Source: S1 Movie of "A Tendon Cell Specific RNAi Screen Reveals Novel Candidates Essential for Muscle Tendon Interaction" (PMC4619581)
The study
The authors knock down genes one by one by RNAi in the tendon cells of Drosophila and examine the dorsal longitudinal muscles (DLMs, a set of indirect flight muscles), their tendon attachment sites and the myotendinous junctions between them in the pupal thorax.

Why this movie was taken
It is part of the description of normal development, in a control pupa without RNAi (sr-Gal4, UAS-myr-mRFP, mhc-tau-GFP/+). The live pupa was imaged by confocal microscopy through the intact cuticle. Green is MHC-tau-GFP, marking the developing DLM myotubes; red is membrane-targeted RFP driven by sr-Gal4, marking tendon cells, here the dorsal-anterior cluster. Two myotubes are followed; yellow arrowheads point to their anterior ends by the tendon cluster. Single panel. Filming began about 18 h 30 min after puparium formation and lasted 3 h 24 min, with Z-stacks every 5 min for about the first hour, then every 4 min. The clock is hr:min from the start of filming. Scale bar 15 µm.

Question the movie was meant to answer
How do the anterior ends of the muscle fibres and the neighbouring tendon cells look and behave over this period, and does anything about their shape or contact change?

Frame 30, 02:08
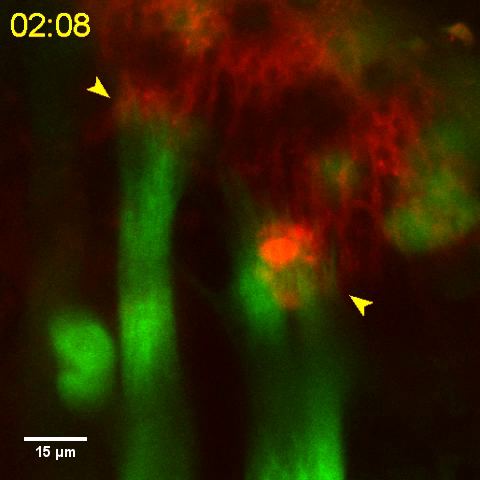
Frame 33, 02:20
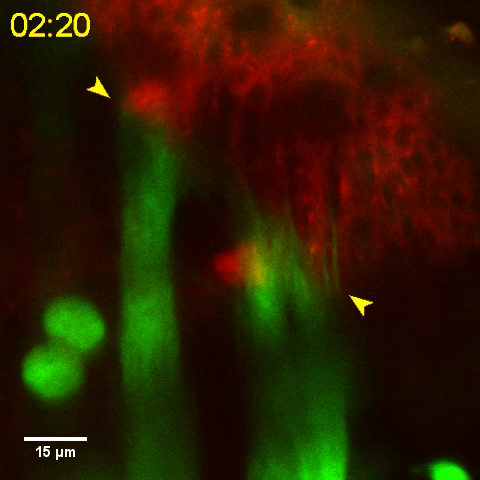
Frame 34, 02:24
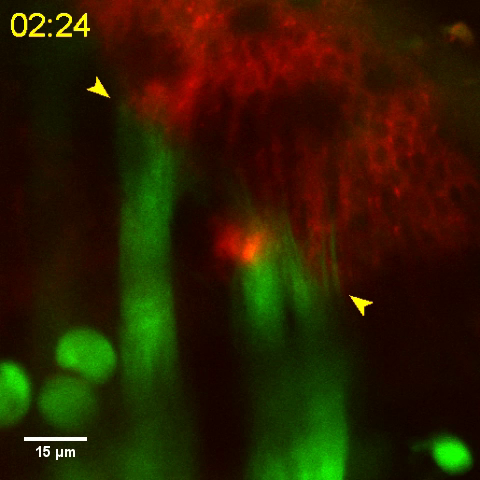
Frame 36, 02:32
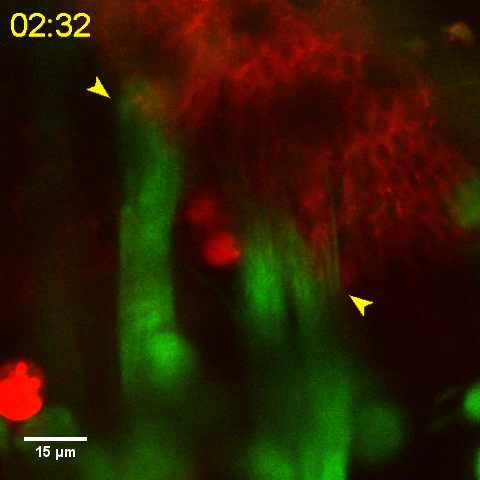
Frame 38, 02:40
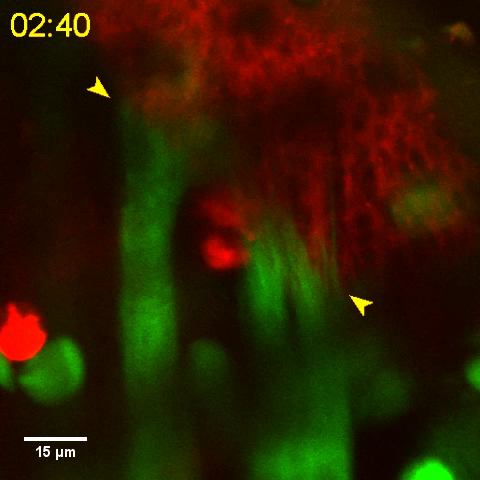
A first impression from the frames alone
A lengthwise cleft opens behind the attached tip and extends toward the attachment. A tau-GFP-poor line appears at about 02:08, deepens in the same place and lasts to 03:24. Its front end creeps toward the tendon while both halves stay joined at the tip. DLM templates are known to split lengthwise. Less expected is the order: the fibre seems to divide from behind toward a contact that is held throughout, so the junction may be the last part to divide. The rear end of the cleft merges into a dim zone of the shaft, so its full length and direction of spread remain inferred. A focal gap is the main alternative.

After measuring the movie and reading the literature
Slit opens behind one flight-muscle fibre's tip
In one of two fibres followed in a single normal fly pupa, a dark slit about 18 µm long opens just behind the tendon-attached end while the end stays mostly joined; it may be the known lengthwise splitting of these muscles, but no split could be seen further back.

First, what could not be shown or went against the claim. Whether the fibre is divided through its depth cannot be tested: the movie gives one plane or an unspecified projection and no muscle membrane marker. The test for a split coming from behind could be run and did not support it. Behind the cleft the shaft shows no gap (valley depth 0.00-0.08 at rows 355-430), nor does the brighter block further back (0.01-0.18), with no increase over time. The shaft is dim, so focus may hide a gap, but "divides from behind" has no evidence here.

What is seen: in 1 of 2 followed myotubes, in 1 control movie, a dark lengthwise slit opens just behind the anterior tip. Its depth rises from 0.07 before 01:40 to 0.70 late, while the neighbouring myotube stays at 0.09 or less on average. It begins as a notch at about 01:44-01:52. Its front moves about 6.5 µm towards the tendon in 16 minutes, then only about 1.5 µm in the last hour. The tip in front stays mostly joined over roughly 8-10 µm, though shallow dips reach 0.35 there at the end, so even the joined tip is not perfectly solid.

Focus was checked. The tendon pattern is steady within about 2 pixels after frame 25 and detrended depth does not follow sharpness or brightness. But the first myotube jumps sideways by about 6 pixels just before onset, its brightness falls as the gap grows, and one frame-to-frame test is weakly positive (0.44), so a focal contribution is not excluded.

Two of three other movies, S3 and S4, have a gap between halves that meet near the tip. Both are Tango1 knockdowns and already open at the start, so they support the shape, not the opening. No second control movie exists.

The likeliest explanation, about 50%, is the known splitting of flight-muscle templates seen locally and late. The nearest paper is the source itself, which reports splitting into six fibres by 18 h and, in S1B Fig, shows gaps within control templates whose anterior ends are undivided. A local fork of the tip, overlapping daughter fibres and a focal effect remain live rivals. The Antp study also filmed splitting; its movies could not be viewed. What is left as new is small: one slit opening two hours or more after splitting is said to end. Its cause, direction and order relative to the junction are untested.

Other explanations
1. Local slit or fork confined to the anterior end of one fibre (bundles of microtubules separating towards different tendon contacts, or a tau-poor pocket), about 20%. For: no gap at rows 355-475; the tip already bears separate finger bundles; MHC-tau-GFP images show dark holes in fibres. Against: floor near background, which is deep for a pocket.
2. Two already separate daughters overlapping in view, their gap exposed as they compact or rotate, about 15%. For: six fibres said to exist by 18 h; the bright left part moves left over frames 22-28. Against: flanks join in front, no gap in the shaft.
3. Slow focus change exposing a pre-existing gap, about 13%. For: focus loss in frames 6-11, sideways jump at 22-25, falling intensity. Against: cleft depth is only 0.03-0.16 in the defocused frames, tendon sharpness is steady and detrended correlations are absent.
4. Intruding cell or trachea, about 2%. A red cell lies there in frames 28-34 but leaves while the gap deepens; tracheae enter from about 48 h.

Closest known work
Nearest: PMC4619581 (source, opened): same muscles, reporter and splitting, with the joined-end geometry in S1B Fig and S4. Left as new: only that, in one control fibre, a slit is filmed opening near the tip at 20.3-21.9 h, after the stated end of splitting.
PMC11601212 (Antp, opened at passages): live imaging of template splitting, delayed on knockdown; the passages read give no direction or order, and its movies could not be viewed, so they may already show this.
PMC3759402 (Rab11, opened at passages): splitting proposed to need new membrane; no live cleft.
PMC6005683 (opened at passages): attachment and compaction timing; no splitting order.
PMC6795481 (opened at passages): tracheal entry from about 48 h.
PMC10151533 and PMC8534295 (opened at passages): nothing on template splitting order.

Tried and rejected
First valley search confused anterior notches between fingers with the cleft; replaced by a position-limited search, a half-maximum front and a control on the neighbouring myotube. Drift code failed once and was rerun. S3 apex-to-tip distance is unstable (14-152 px) and gives no number. S4 is already split at frame 1, so gives no growth. Searching the shaft behind the cleft found no gap, so "divides from behind" was dropped and the splitting probability lowered from 70% to 50%, the novel case from 0.25 to 0.12.

